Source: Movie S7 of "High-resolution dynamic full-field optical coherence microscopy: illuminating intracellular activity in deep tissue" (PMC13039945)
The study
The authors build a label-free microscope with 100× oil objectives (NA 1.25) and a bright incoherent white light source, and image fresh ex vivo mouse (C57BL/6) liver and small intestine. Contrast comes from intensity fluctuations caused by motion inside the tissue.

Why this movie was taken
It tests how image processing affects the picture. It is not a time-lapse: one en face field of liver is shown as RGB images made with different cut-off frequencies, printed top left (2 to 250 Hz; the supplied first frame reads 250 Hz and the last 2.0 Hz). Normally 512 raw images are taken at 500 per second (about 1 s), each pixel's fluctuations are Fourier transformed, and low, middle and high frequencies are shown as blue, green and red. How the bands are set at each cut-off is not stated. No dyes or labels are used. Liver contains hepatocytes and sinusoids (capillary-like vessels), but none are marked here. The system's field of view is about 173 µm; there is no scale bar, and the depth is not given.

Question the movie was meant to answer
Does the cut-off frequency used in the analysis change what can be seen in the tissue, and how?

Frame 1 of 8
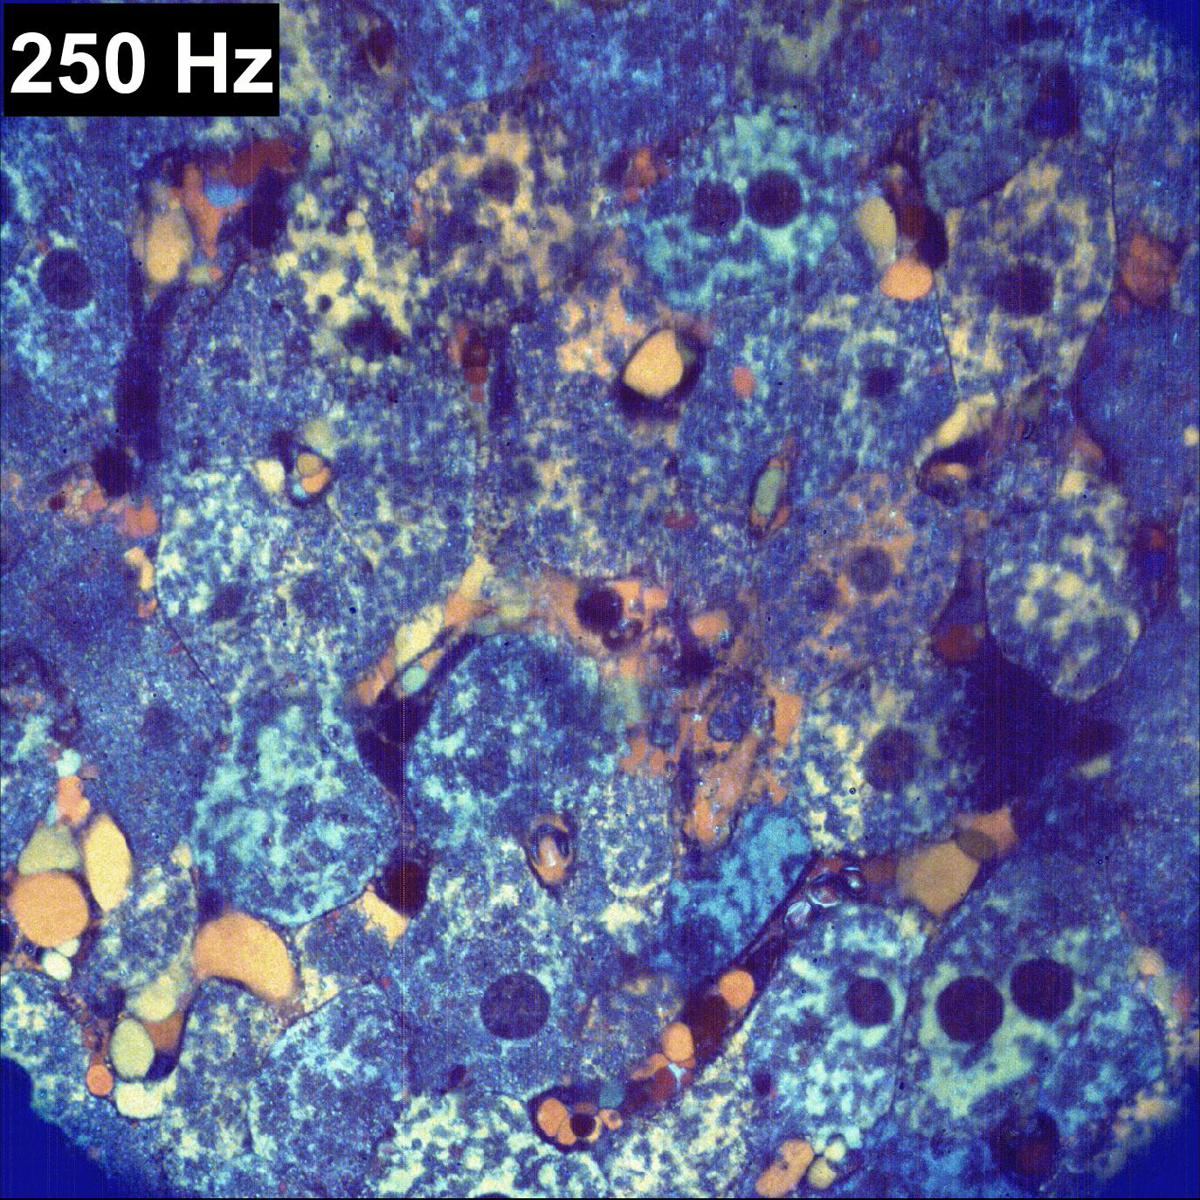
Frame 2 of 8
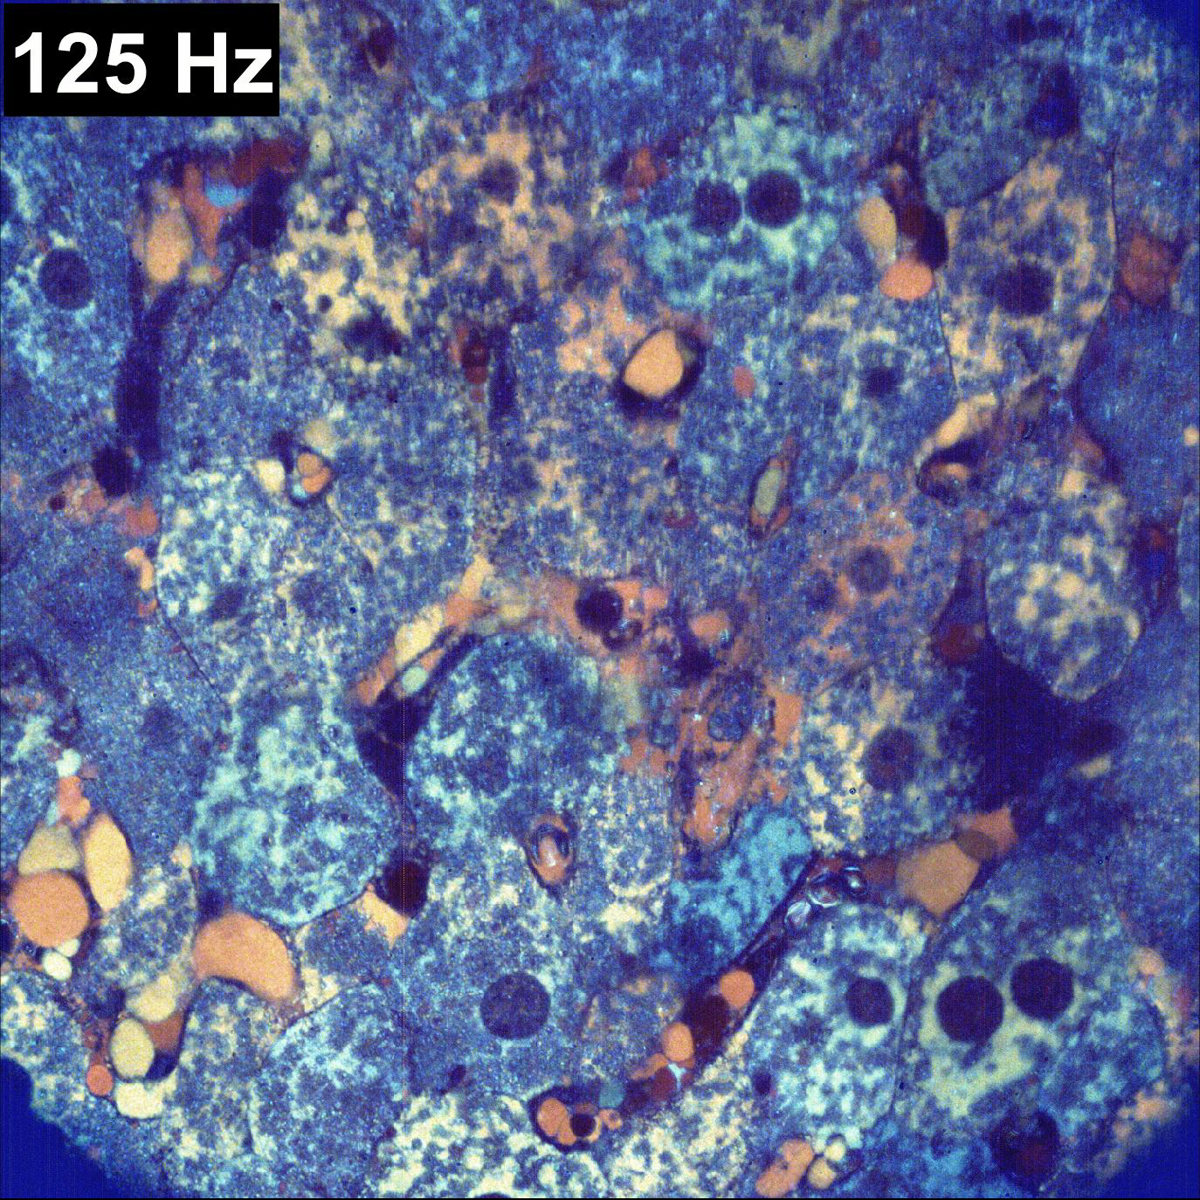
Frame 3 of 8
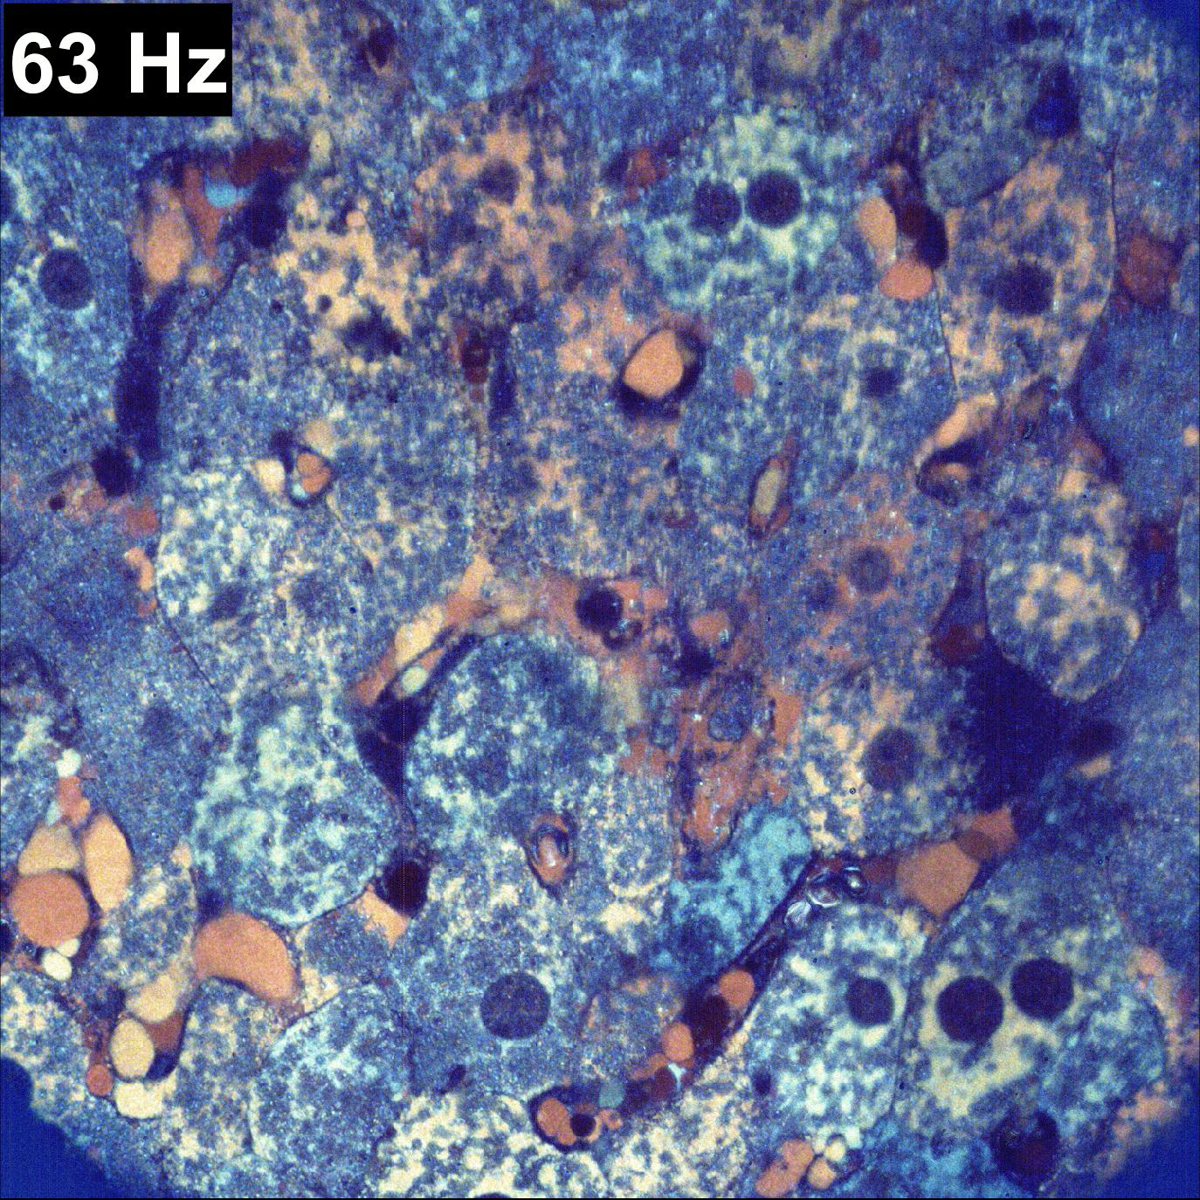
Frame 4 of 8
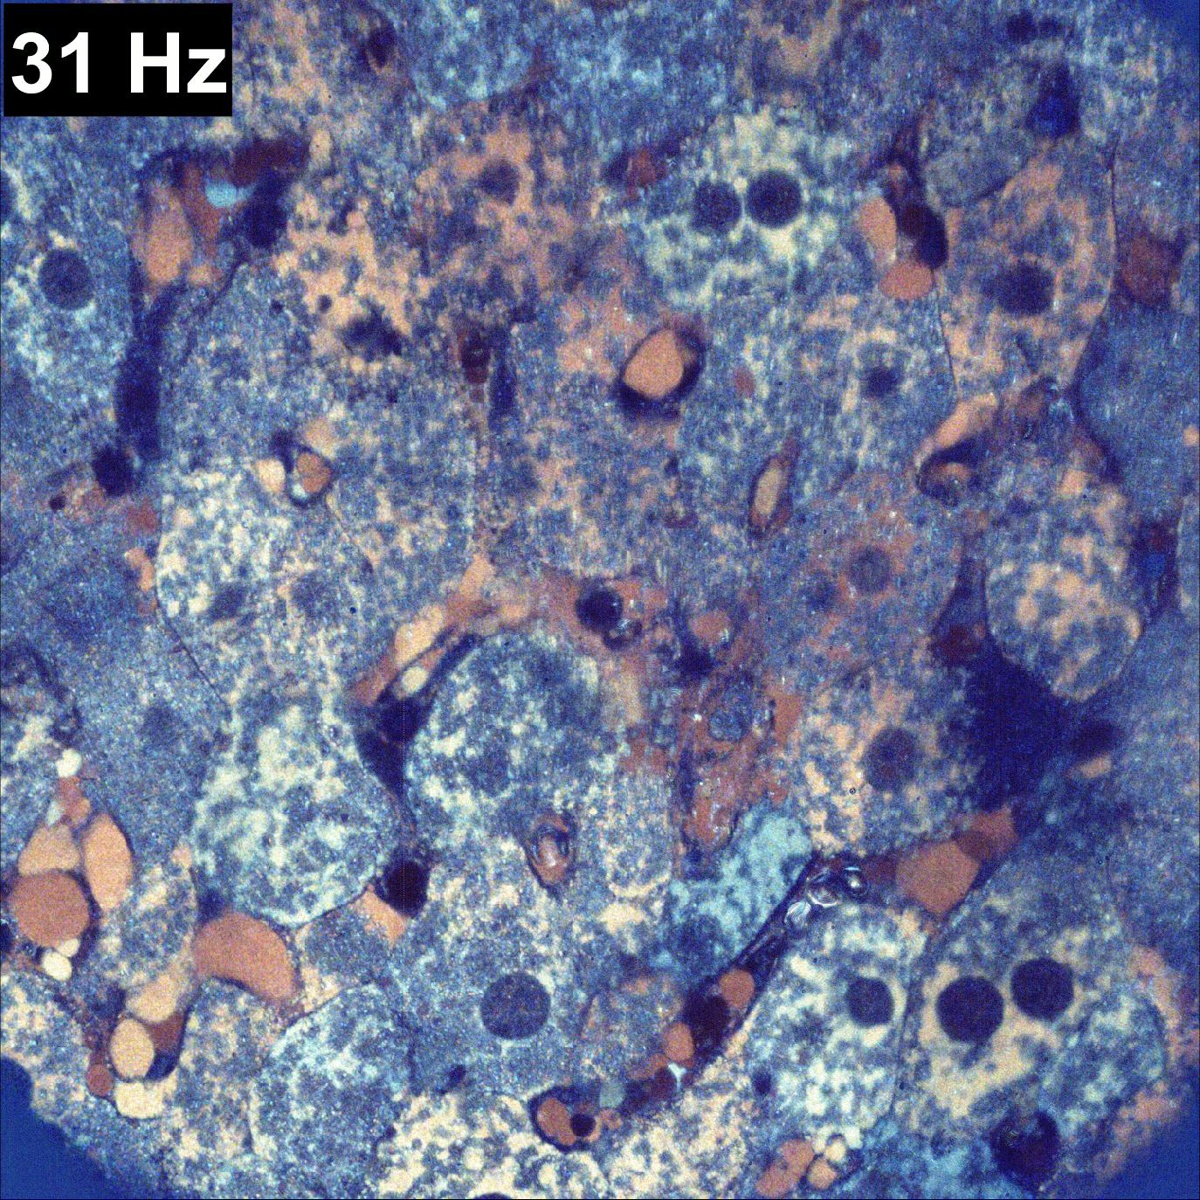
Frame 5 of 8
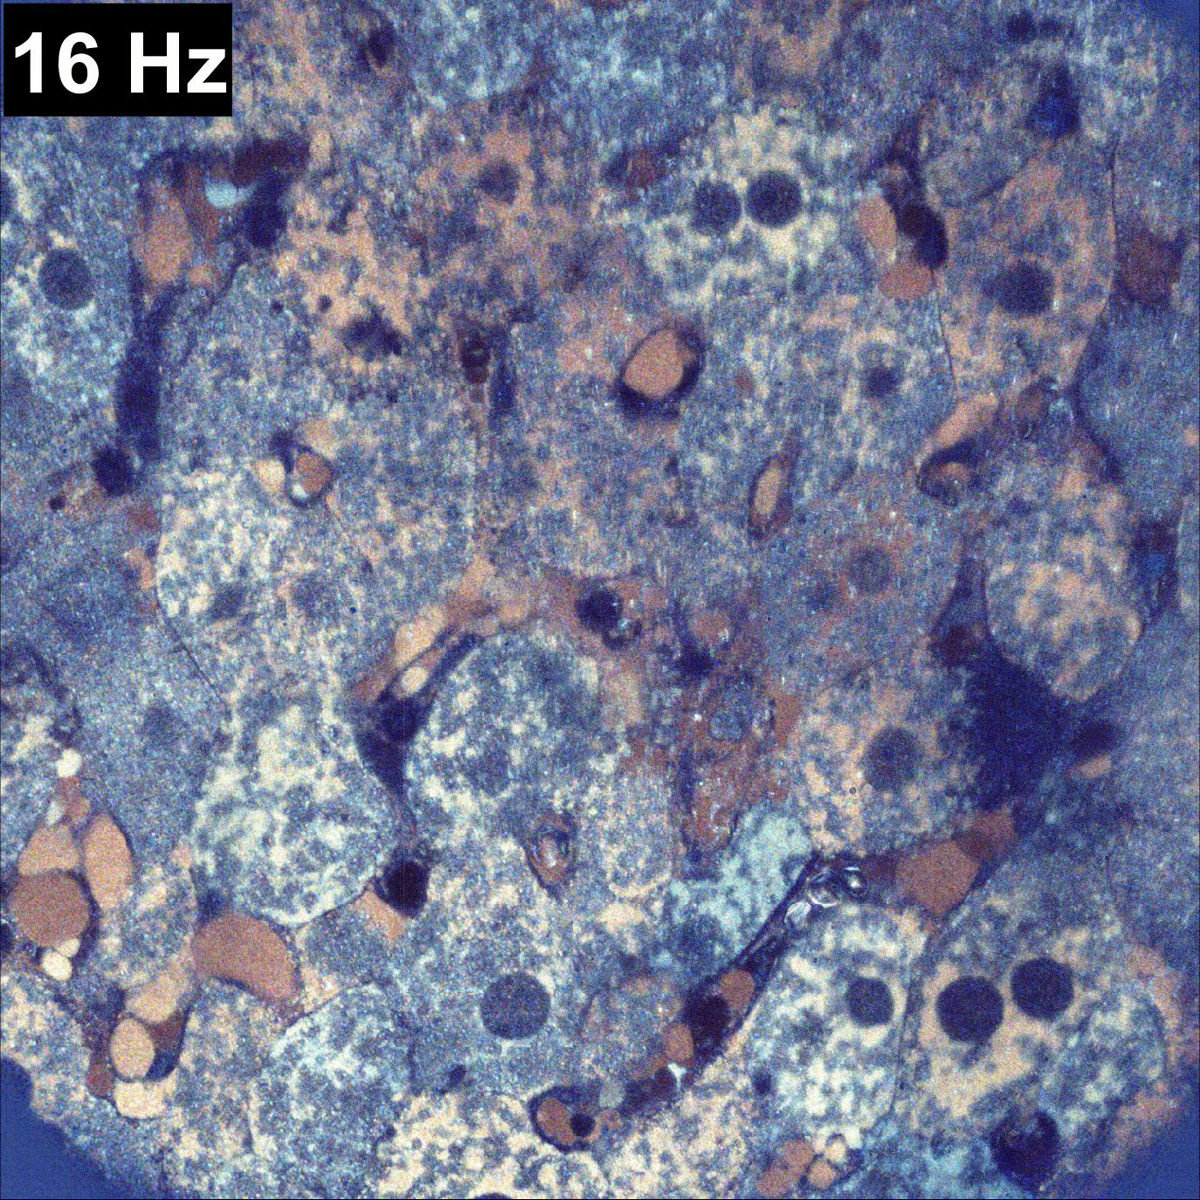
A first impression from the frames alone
Touching smooth bodies in one cluster have different spectra, and their full-band ranking appears to predict which fade at 2 Hz. In the full-band view these neighbours do not share one frequency balance. The largest round body is most weighted to high frequencies, the oval beside it is intermediate, and the oval at the foot of the lower cluster leans more toward middle and slow frequencies. At 2 Hz the large round body falls well below cytoplasm, the intermediate oval falls less, and the lower oval stays close to cytoplasm. One label such as 'bleb' does not explain this spread. Inference: the bodies may differ in dilution, crowding or organelle content, for example as blebs swell and take on water, or they may be different things (blebs, blood cells, plasma pockets). If graded, the spectrum could act as a label-free readout of how far each bleb has swollen. The ranking is by eye, and both views come from the same recording, so they are not independent tests.

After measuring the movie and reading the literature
Neighbouring bodies in liver vessels fluctuate at different speeds
In one excised mouse liver, smooth bodies packed side by side in a small vessel flicker with different mixes of fast and slow motion, but the paper already plots such differences, and the apparent prediction of which bodies fade at 2 Hz is mostly the slow (blue) signal seen twice.

In this fresh mouse liver, a vessel-like space is packed with smooth bodies that touch but differ in colour, which stands for the balance of fast and slow flicker. The first reader ranked three of them and saw the faster ones fade most when only motion up to 2 Hz is kept.

What the idea needs and does not get: no label says what the bodies are, and no swelling or time series exists. The size tests that could be run were null: area in 14 bodies (rho -0.18) and volume in 8 (rho -0.43, p = 0.29). The volume test is weak, because most voxels are clipped and drift was not corrected.

What is seen: the ranking is real in 3 of 3 named bodies. Red/green is 1.25, 1.05 and 0.96, and they sit 36, 16 and 10 grey levels below cytoplasm at 2 Hz. Fourteen bodies across the field follow the trend, rho -0.84.

Movie S2 cuts through the same cluster in separate recordings. The three named bodies keep their order in the unclipped blue channel in 8 of 8 planes, and 97% of blue variance lies between bodies. But constancy is not general. By red/green only 3 of 7 bodies hold steady, 3 drift and 1 is fully clipped. The bean-shaped body overtakes the large round one with depth, which meets the first reader's refutation criterion for that pair.

The 'prediction' is mostly built in. At 2 Hz red and green are one image (r 0.997) and nearly repeat blue. Blue in the first frame already gives the 2 Hz order (rho 0.95; 0.99). With blue held constant the red/green link drops to -0.43.

The best reading is that these are separate compartments whose contents move differently. Why is untested. Mixed identities are at least as plausible as graded swelling; the authors suggest erythrocytes, platelets and immune cells. This covers one field in one liver.

The source paper has the core result. Fig. S5g plots different spectra for three neighbouring sinusoid structures, and its caption says the red ones are lost at a 30 Hz cut-off. Fig. S2e states that the signal does not change from top to bottom of cells. Figs 1, 2 and S6 show the same kind of bodies. Left as new is a partial depth check on 7 bodies and two null size tests. The finding is true, expected and in print, so interest is low.

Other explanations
1. Graded bleb swelling or dilution, about 0.1. For: smooth, rounded bodies with R/G spread from 0.96 to 1.45. Against: no size relation in 14 sections or 8 volumes; two of the smaller bodies have the highest R/G (I 1.45, J 1.39). Both tests weak: area is one section, volumes mostly clipped.
2. Mixed identities (blood cells, platelets, immune cells, plasma, blebs), about 0.5. For: distinct looks in one vessel; authors suggest erythrocytes, platelets, immune cells. Against: no labels; no nucleus visible in many bodies.
3. One spectrum shape at different brightness over a noise floor, about 0.15 as the whole cause. For: G alone tracks 2 Hz (rho +0.88); clipping in S2. Against: A exceeds E in red (235 vs 214) but is below it in blue (126 vs 165), which one brightness scale cannot give.
4. Focus, depth or position, about 0.05 as the main cause. For: A, C and D drift with depth. Against: neighbours in one plane differ; A, B, E order holds in 8 of 8 planes.
5. Sampling noise, below 0.02.
Rivals 1 and 2 are causes of the best explanation, so the figures do not sum to one.

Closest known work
PMC13039945 (source, opened): nearest. Same: adjacent sinusoid structures with different spectra, the fast ones lost at low cut-off (Fig. S5f-g), and stable signal through hepatocyte depth (Fig. S2e). Different: other bodies; no sinusoid-body depth series or size test. Left as new: only a partial depth check on 7 bodies and null size tests.
PMC12642996 (opened, passages): dynamic OCT guide; frequency bins and power-law exponents separate tissue components, and a low exponent means noise. No sinusoid bodies in passages read.
PMC9981581 (opened, passages): mouse gut plexus, structures separated by low, medium and high bands up to 25 Hz.
PMC9352293 (opened, passages): mouse liver dynamic OCT by variance, vessel-like zones; no resolved sinusoid bodies in passages read.
PMC12384366 (abstract opening only): FF-OCT of dying, blebbing HeLa cells; morphology, not spectra.
Searches on hepatic blebs and swelling gave no match; titles and abstracts only.

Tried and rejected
Sampling noise or by-eye bias: rejected. S8 as independent support: rejected, shared noise. Independence of S2 planes 39-41 from S7 not proven, since scaling or crop differs; R/G means without those planes vs 2 Hz R, rho -0.96, n = 7, but B, D and F are partly or wholly clipped. My first draft said most bodies keep their R/G through depth; the count is 3 of 7, so this is withdrawn. Volume test: null, but 7 of 8 bodies have over 30% clipped red voxels and registration returned zero drift although the cluster visibly shifts. Blue region means stay constant while blue pixel noise decorrelates with cut-off (r 1.0 to 0.30): unexplained, as the band setting is not stated. A script failed on syntax and was rerun.

